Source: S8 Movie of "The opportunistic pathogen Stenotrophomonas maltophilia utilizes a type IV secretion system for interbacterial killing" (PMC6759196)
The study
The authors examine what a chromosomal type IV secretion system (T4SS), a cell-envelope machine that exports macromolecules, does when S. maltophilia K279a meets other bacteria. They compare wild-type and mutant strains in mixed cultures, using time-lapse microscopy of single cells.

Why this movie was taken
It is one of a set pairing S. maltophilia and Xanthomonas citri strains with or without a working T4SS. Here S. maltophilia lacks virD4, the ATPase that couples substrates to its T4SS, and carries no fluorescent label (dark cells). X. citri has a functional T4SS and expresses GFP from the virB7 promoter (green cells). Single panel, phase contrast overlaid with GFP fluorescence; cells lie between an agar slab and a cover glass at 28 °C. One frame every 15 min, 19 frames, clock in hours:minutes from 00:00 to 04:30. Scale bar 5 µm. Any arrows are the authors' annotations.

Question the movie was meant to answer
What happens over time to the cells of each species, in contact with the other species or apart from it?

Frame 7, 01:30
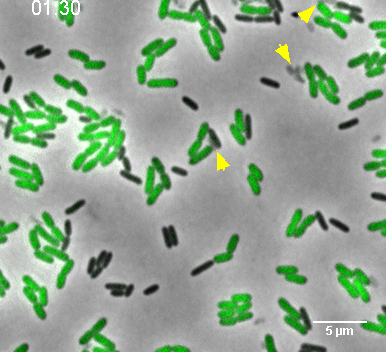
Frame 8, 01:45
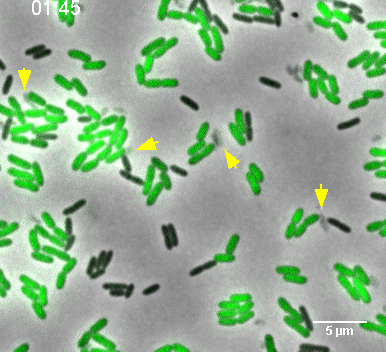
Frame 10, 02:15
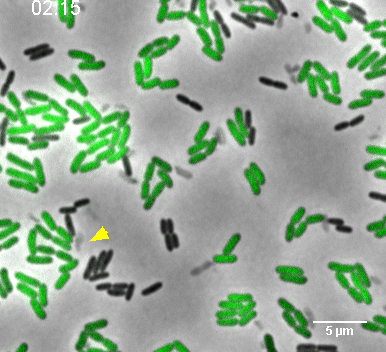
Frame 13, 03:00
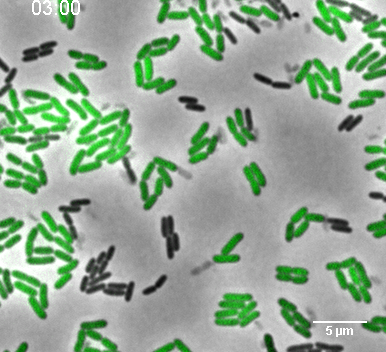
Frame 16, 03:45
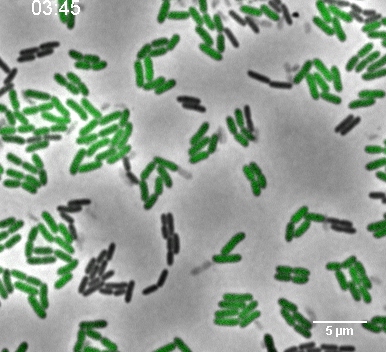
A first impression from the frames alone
Several long-term survivors are sisters of cells that lysed. Seen: below the left cluster the upper daughter is lost at 01:45 while its sister lives and divides; beside the lower-left group the lower daughter is lost at 02:15 while its sister lives and divides. The earlier notes record the same split at the upper-central pair (02:30) and top column (02:45). Established: sisters are normally genetically almost identical. Inference: pre-existing heritable resistance is an unlikely explanation for these survivors; contact geometry, chance of delivery, unequal immunity-protein inheritance or a later fall in attack fit better. The survivor below the left cluster also sits between two killed neighbours, so nearby lysis is not sufficient to kill it.

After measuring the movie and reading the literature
One sister lyses, the other keeps dividing
In four of the eight Stenotrophomonas sister pairs we could follow beside Xanthomonas, one sister burst and the other lived on, no more often than chance would split such deaths, and no bursting was seen after Xanthomonas had nearly stopped growing.

When X. citri attacks S. maltophilia that lacks a working T4SS, sisters need not share a fate. In 4 of 4 named places a mother divides, one daughter becomes a ghost and the other lives on, at 01:45, 02:15, 02:30 and 02:45. The survivor below the left cluster does lie between two lysed cells and still divides.

The four were picked for being split, so I counted what else could be followed: 8 pairs born beside X. citri, 4 split, 4 with both alive, none with both lysed after separating (by eye). If 4 deaths fall at random among such pairs, all landing in different pairs has probability 0.38 to 0.62. So splitting is no commoner than chance. Two constricted cells, one here and one in S9, lost both halves together, so separate fates may begin only at separation.

Exposure helps explain which sister dies: in 3 of 4 pairs the killed one touched X. citri more. The upper-central pair does not fit. The source paper's 35% lysis of contacted wild-type cells would give about 45% split pairs. Each dead sister shows her lineage could be killed, so fixed inherited resistance is unlikely in these four lineages. Unequal immunity protein or pole age is untested.

Later safety looks general. The detector finds 10 lyses in f7-12 and none in f13-19; it misses deaths under glare, but none was seen by eye either. Contact intervals are 71 before and 64 after, though contact pixels fall by a third. Equal hazard is unlikely (p 0.002-0.009, post hoc). At about that time isolated X. citri drops to 0.04 doublings per hour while S. maltophilia still grows at 0.28. Falling attack is my reading; falling sensitivity or exhausted contacts also fit.

Controls: 0 lyses without the attacker's T4SS in S7, and 1 split pair in S9. In S9 a lone X. citri colony still grows late and late lysis is clear at 2 sites, but of 17 detector hits only those 2 were clear, and a second colony's growth reading was flat though unreliable. Published lysis over 30 h on depleted pads counts against a simple starvation switch.

The source pictures one of these pairs in Fig 2E without remark and plots incomplete killing, not lineage or timing. The finding is real but ordinary: incomplete contact killing predicts it. The end of killing is the more interesting part, from a single field.

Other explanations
1. Pre-existing heritable resistance (about 0.03 for these 4): against, 4 of 4 have a lysed sister. For, survivors keep contact about 2 h; but no contacted cell was seen to lyse after 02:45. Re-challenge not possible here.
2. Unequal immunity protein, envelope state or pole age (about 0.1 as main cause): untested; best room for it is pair C. S3 Table lists only partial X-Tfi homologues (26-58% identity). No excess splitting needs explaining.
3. Falling target sensitivity as S. maltophilia slows (about 0.1 as main cause of the late silence): not excluded, though targets still grow at 0.28/h.
4. Vulnerable contacts used up (about 0.1): contact pixels fall by a third, which is for it; C's side contact persisting at 0.9-1.0 is against it being all.
5. Ghosts as shields: possible for B, D and the fifth early pair; A's and C's survivors keep X. citri contact.
6. Tracking or focus error (under 0.05): divisions seen frame by frame, no drift.

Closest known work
Nearest: PMC6759196, the source (opened): same movie, incomplete killing plotted, pair A pictured. What is left as new is only the lineage reading (4 split of 8 pairs, as chance gives) and the time course of killing.
PMC7286519 (opened): X. citri T4SS kills E. coli; T4SS density proposed to set the probability of transfer, which fits chance delivery. Against a simple starvation switch: X. citri on depleted pads shows many lyses over 30 h, though those cells are adapted.
PMC10933484 (opened): X. citri immunity proteins protect against self-intoxication; no target-sister fates in passages read.
PMC7274471 (opened): T6SS corpse barriers; different weapon, no sister comparison in passages read.
PMC4348357 (opened): kin-lysis danger signal in P. aeruginosa; no sister fates in passages read.
PMC6200413, PMC7858629 (abstracts only): contact-killing microscopy protocol; glucose protection from T6SS. No returned title or abstract opening reported sister-split survival under T4SS attack.

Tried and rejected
Simple colour thresholds reclassified dark cells under green glare; replaced by per-object colour with hand-set cuts. GFP fading was not used as a gauge of T4SS loss: early saturation, unknown display scaling, likely bleaching. Automatic late lysis counts in S9 were rejected after viewing: 2 clear sites of 17 hits. The same detector gave 0 in S7 but missed A, B and C in the main movie, so its counts are incomplete. Splitting as more frequent than chance: tested, not supported.

